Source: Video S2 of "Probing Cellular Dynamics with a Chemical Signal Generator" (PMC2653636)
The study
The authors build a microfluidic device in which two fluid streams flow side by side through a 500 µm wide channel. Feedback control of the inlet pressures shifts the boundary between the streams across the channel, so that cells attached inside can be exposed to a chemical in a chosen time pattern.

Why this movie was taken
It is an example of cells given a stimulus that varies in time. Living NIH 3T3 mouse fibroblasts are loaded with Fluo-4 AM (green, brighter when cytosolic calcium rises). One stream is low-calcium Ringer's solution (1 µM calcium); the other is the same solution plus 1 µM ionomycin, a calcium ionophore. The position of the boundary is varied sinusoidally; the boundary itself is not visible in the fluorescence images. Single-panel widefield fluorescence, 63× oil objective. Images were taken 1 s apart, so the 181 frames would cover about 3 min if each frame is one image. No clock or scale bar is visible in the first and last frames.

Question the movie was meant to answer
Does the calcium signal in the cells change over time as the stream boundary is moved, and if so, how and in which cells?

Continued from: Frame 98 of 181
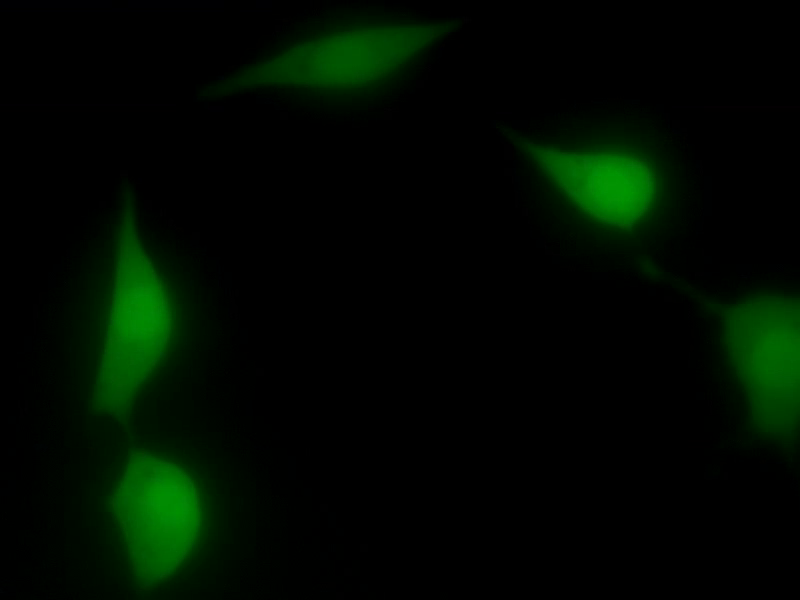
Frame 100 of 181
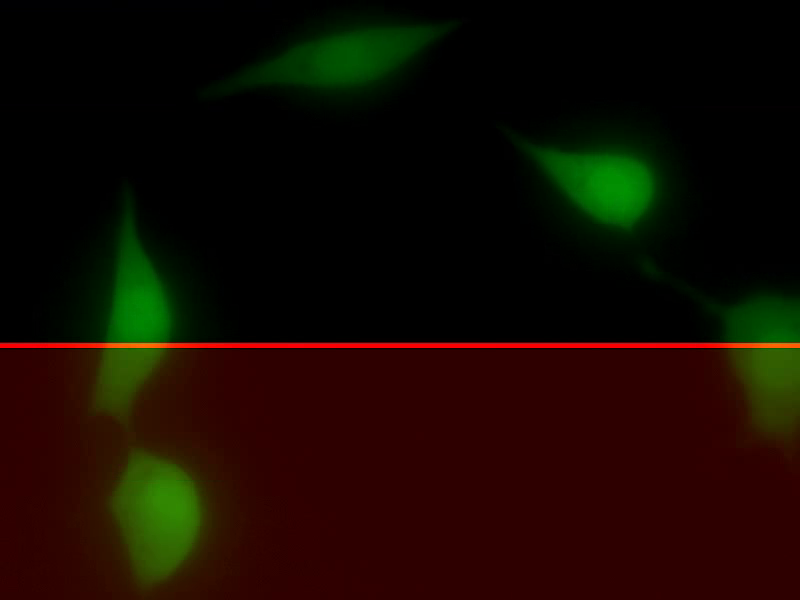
The fourth ionomycin pulse is reaching the fibroblasts before any has returned to resting calcium, and none has yet responded. Within about 1 s of entering, the stream marker covers the whole lowest cell, the lower third of its spindle-shaped neighbour and more than half of the cut-off cell. All five cells are still losing Fluo-4 signal, by about 2-4% over these 2 s, so the pumps still lead. A turnaround this early is not expected, because in the third pulse each cell went on falling for a second or two after coverage.

This arrival comes about 20 s after the third, matching the previous 20 s gap, so the cells now meet a nearly regular cycle. The lowest cell spends about half of each cycle in ionophore, which leaves its membranes little time to wash out and probably helps keep its ripple small. Exposure time cannot be the whole explanation, because the cut-off cell, uncovered about as long as the neighbour, ripples far less.

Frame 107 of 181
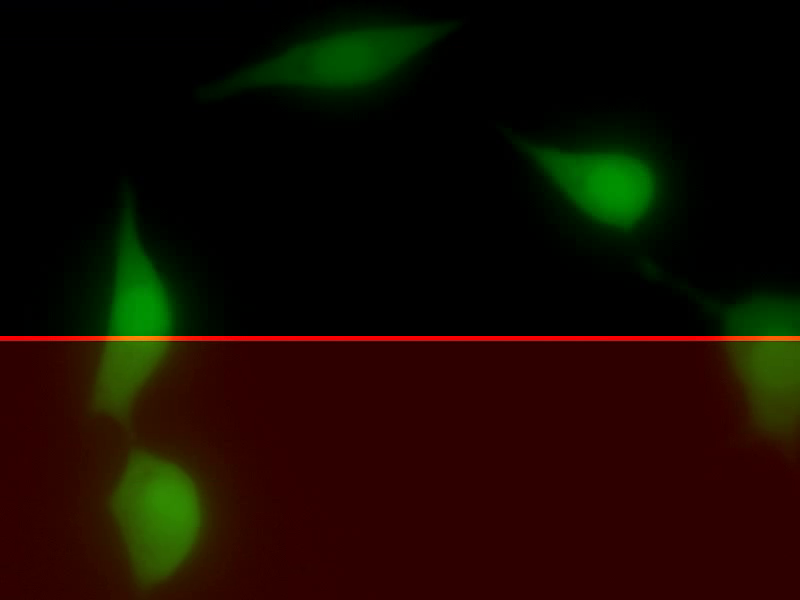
All five fibroblasts again raise their cytosolic calcium, so repeated ionomycin pulses still drive graded responses in cells that partly recover between them. The spindle-shaped neighbour, fully covered for about 6 s, again responds most: its Fluo-4 signal turns upward 1-2 s after coverage and gains about 12% from its trough. Fresh ionophore has probably pushed leak past the pumps again, from stores that are not exhausted or by entry from the bath.

The far spindle-shaped cell gains about 8% after about 3 s of coverage that leaves its upper tip in Ringer's, well below its 22% in the third pulse, so the smaller dose probably gave a smaller response. The teardrop-shaped cell gains about 6% and the cut-off and lowest cells about 2%. All gains are smaller than in the third pulse, and four cells stop below their third-pulse peaks, which a fixed dye ceiling cannot explain. Partly drained stores, or calcium pumped out into a bath that returns little, probably contribute. The stream is already withdrawing.

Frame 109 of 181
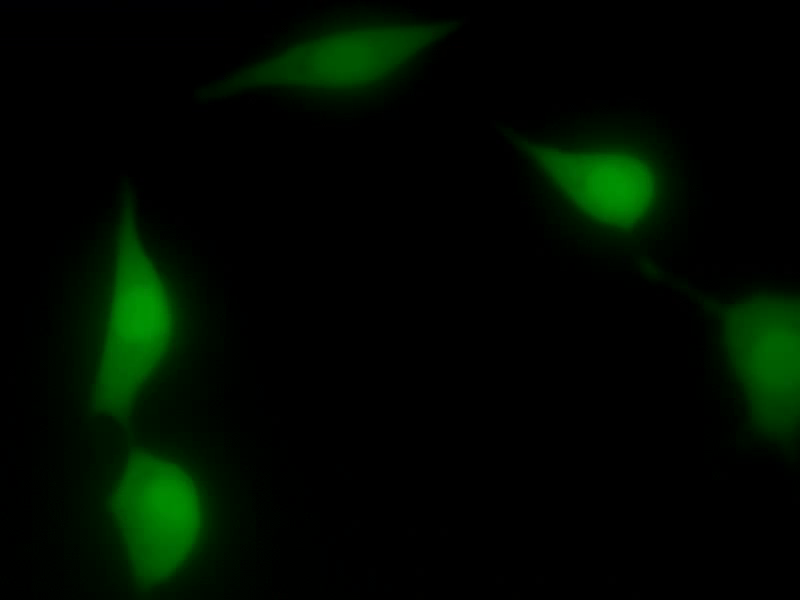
All five fibroblasts are back in plain Ringer's with cytosolic calcium still raised, as the fourth ionomycin pulse ends about 10 s after it began. The stream marker crosses the lowest cell and leaves the field within 2 s, and no cell's Fluo-4 signal changes by more than about 1%, so the cells are at the crest of this response. The ionophore outside is removed much faster than the cells can clear calcium, probably because ionophore kept in their membranes still feeds the leak.

The spindle-shaped neighbour is bright from its upper process to its lower end, so its renewed rise involves the whole cell, and it nearly matches its third-pulse peak. The other four crest lower than in the third pulse: the teardrop-shaped cell by about 11%, the lowest and cut-off cells by about 9%, and the far spindle-shaped cell by about 7%. Less calcium is therefore being mobilised in most cells with each cycle, probably because stores are draining or calcium is being exported to the bath. The coming interval tests whether the far cell and the neighbour again decline first, as after the two previous pulses.

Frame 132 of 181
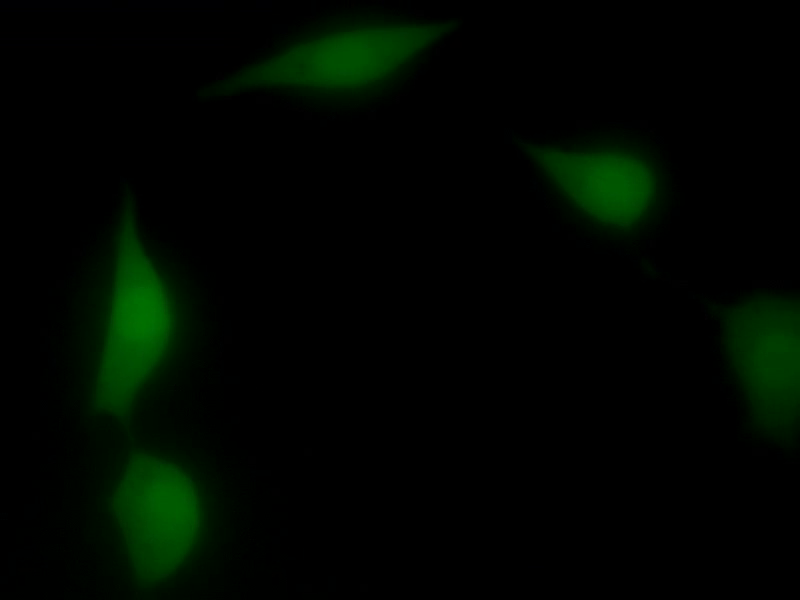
All five fibroblasts are now clearing calcium over about 23 s, and far more completely than between pulses. The teardrop-shaped, cut-off and lowest cells lose about 35-42% of their Fluo-4 signal through the whole cell, and the cut-off cell's thin process has nearly faded from view. The spindle-shaped neighbour falls by about a quarter. The far spindle-shaped cell falls by only about 10% and then stops, still more than 20% above its starting brightness. With ionophore washing out, SERCA and plasma-membrane pumps probably now outpace leak. Unequal declines make uniform bleaching an insufficient explanation, though faster bleaching of bound dye could contribute.

The fall is slow at first in the three strongest responders and steepest only about 11-14 s after the stream has left, as expected if retained ionophore, or a flattened dye response, delays the visible recovery. The teardrop-shaped cell overtakes the neighbour, so the earlier order of recovery does not simply reflect a fixed pump speed in each cell.

The ionomycin stream is seen only briefly, touching the lowest cell's lower tip for about 3 s some 15 s into the interval, and that cell keeps fading. So small a dose apparently cannot reverse its recovery, which suggests the earlier, deeper pulses had been sustaining its raised calcium.

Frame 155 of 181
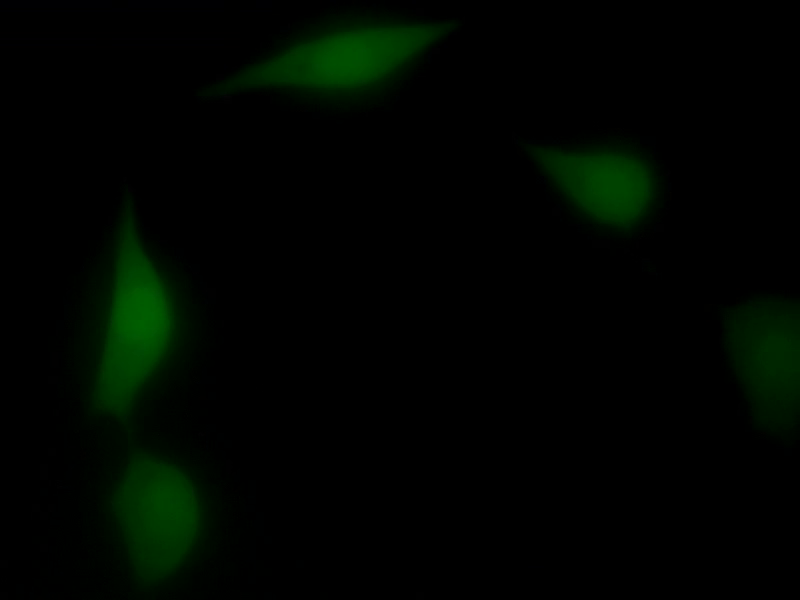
Four of the fibroblasts are still settling toward resting calcium, now about 46 s after the last deep ionomycin pulse. The cut-off, lowest and teardrop-shaped cells lose a further 25-40% of their Fluo-4 signal over these 23 s, more slowly as they go, and the cut-off cell's thin process is almost lost from view. The neighbour loses about 16%. The far spindle-shaped cell does not change, so leak and removal are balanced there, but at a signal still about 23% above its start. SERCA and plasma-membrane pumps probably outpace a shrinking leak in the others as ionophore washes out. Some drained store calcium may also have left the cell, which would weaken the leak further.

The resting pattern has largely returned: the two spindle-shaped cells are brightest and the cut-off cell faintest. This supports the idea that resting differences reflect dye loading or thickness, while ionomycin temporarily reordered the cells. The far cell's steadiness argues against uniform bleaching; its raised level may reflect residual ionophore or, in part, the slow upward creep it showed before any stimulus.

No stream marker appears in this interval. The pulsed stimulus has apparently left the cells, and the calcium response proves largely reversible, with recovery taking tens of seconds.

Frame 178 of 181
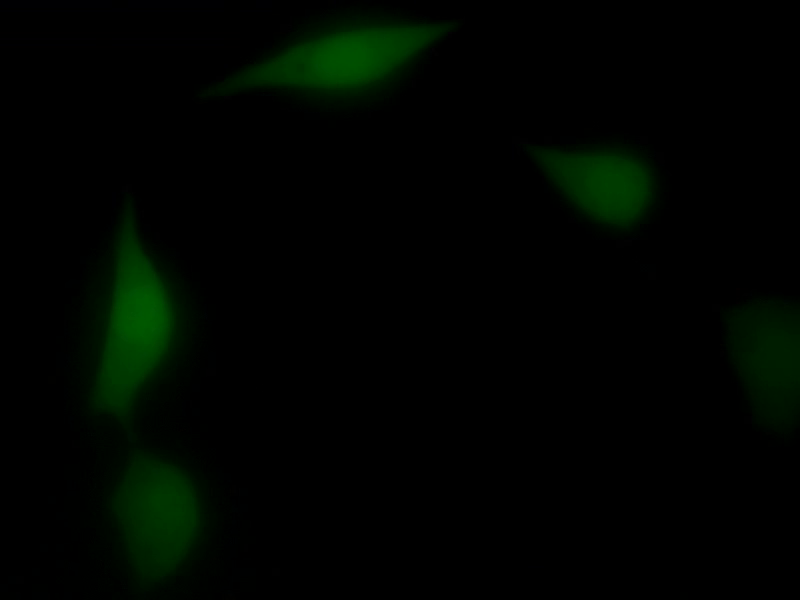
The fibroblasts have finished most of their recovery, and the clearance that remains is slow. Over these 23 s in plain Ringer's, the cut-off and lowest cells lose about another fifth of their Fluo-4 signal, the teardrop-shaped cell about 10% and the neighbour about 7%, all less than in the previous interval. The far spindle-shaped cell is steady. This flattening, about 69 s after the last deep pulse, fits residual ionophore leaving the membranes while SERCA and plasma-membrane pumps bring leak and removal back toward balance. Every cell still sits about 23-37% above its starting brightness. The teardrop-shaped, lowest and cut-off cells have nevertheless cleared about nine tenths of their rise, the neighbour about three quarters, and the weakly responding far cell about half.

No stream marker is seen and no cell rises again, so sustained signalling apparently needed repeated ionomycin. The cells also keep their shape and dye, which argues against gross membrane damage. Across the movie, calcium rises within seconds of sufficient exposure but clears over tens of seconds, so the cells partly integrate the pulses, with a ripple in all five that is largest in the two spindle-shaped cells. The frames cannot show whether the ER stores have refilled; a further pulse would test that.

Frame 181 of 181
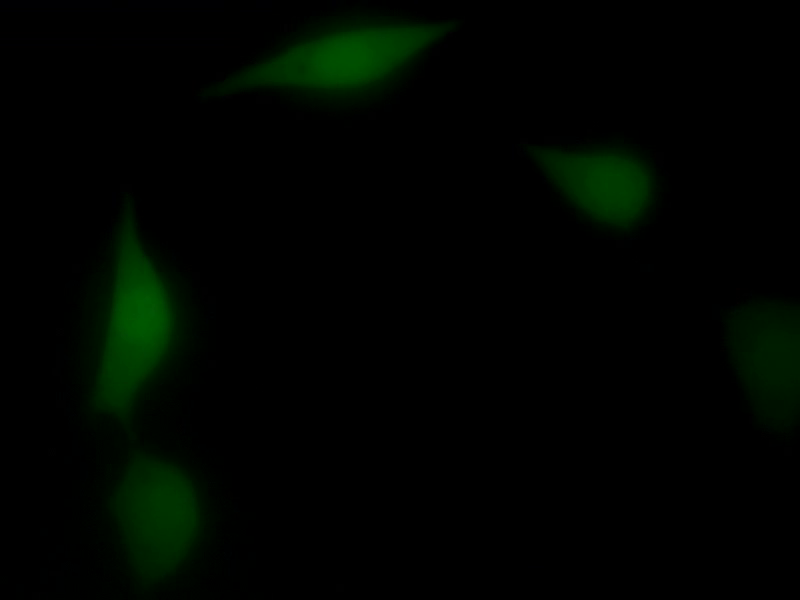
The five fibroblasts are holding a calcium balance close to, but not quite at, their starting level, about 72 s after the last deep ionomycin pulse ended. No cell's Fluo-4 signal changes by more than about 2% in these last 3 s, and no stream marker appears. Pump removal and leak are therefore probably close to matched again. All five cells remain about 22-35% brighter than at the start; residual ionophore may hold calcium slightly up, although single-wavelength Fluo-4 cannot exclude slow focus drift, especially in the two spindle-shaped cells that crept up before any stimulus.

The movie thus ends with an answer to its question: calcium does change as the boundary moves, cell by cell, in the order the stream reaches them, and each of the three deep pulses raises it in all five cells. Each cell's response reflects its dose and how far it had recovered, and slow clearance blurs the pulses into a raised level with a ripple. Whether entry from the bath or ER release supplied most of that calcium remains unresolved, because Fluo-4 reports only the resulting calcium level, not its source.

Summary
Ionomycin carries calcium across membranes, so cytosolic calcium in these fibroblasts reflects leak from the ER and bath set against SERCA and plasma-membrane pumps. For about 42 s all five cells hold nearly steady. The first pulse (about 43-48 s) raises calcium strongly only in the lowest cell, beginning about 1 s after coverage; it peaks about 3 s after the stream withdraws, then starts to fall. A deeper pulse (about 59-70 s) recruits the other four in the order the stream reaches them and lifts the lowest cell well above its first peak. Pulses at about 79-90 and 99-108 s find recovery incomplete, and each turns the decline into a new rise in all five cells: about 22-23% in the two spindle-shaped cells in the third pulse, less in the fourth, and only about 2-4% in the lowest and cut-off cells. After a last brief touch at about 123-125 s, the cells clear over tens of seconds to levels about 22-36% above their starting brightness. Fast rises and slower clearance make the cells partly integrate the pulses, probably because ionophore lingers in their membranes.

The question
Yes: calcium changes over time as the boundary moves, in all five cells. The lowest cell responds first and almost alone (frames 44-60), and deeper coverage recruits the rest (frames 60-70). Calcium then stays raised with a ripple that follows the roughly 20 s cycle in every cell, with troughs near frames 81-83 and 101-103 and peaks near frames 69-71, 88-90 and 106-108; it is largest in the spindle-shaped cells. It falls after deep pulses stop (frames 109-181). The movie answers clearly whether, when and in which cells calcium changes, but only partly how. Single-wavelength Fluo-4 gives no calibrated concentration, and there are five cells and no ionophore-free control. ER release and entry cannot be separated, and three deep pulses at one period cannot show how following depends on frequency.

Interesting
1. Calcium shows no clear spread from the lowest cell to its closely placed neighbour after the first pulse (frames 49-60). The neighbour gains only about 5%, which glow from the bright cell or a grazing dose could explain. Functional coupling may be weak or absent. Confidence is moderate, since a small transfer could go undetected. Uncaging calcium or injecting a gap-junction-permeant dye into one cell would test this.

2. All five cells ripple, but the spindle-shaped cells ripple several times more than the lowest and cut-off cells (frames 71-108), and four cells reach a lower peak in the fourth pulse than in the third. Time in Ringer's explains part of the first difference, but the cut-off cell is uncovered about as long as the neighbour. Cell shape, pump capacity or a flattening dye response could contribute, and draining stores could explain the falling peaks; confidence is low. A ratiometric, lower-affinity indicator, equal exposures and many cells would test it.

3. The grazing first pulse raises Fluo-4 locally in the cut-off cell: roughly 20-40% at its covered lower end and almost nothing at its uncovered top, fading over about 10 s (frames 45-59). A weak local dose may raise calcium only where ionophore enters, whereas full coverage raises it throughout. Confidence is low to moderate because this end is very dim. Holding the boundary across one brightly loaded cell would test whether calcium stays confined to the exposed part.

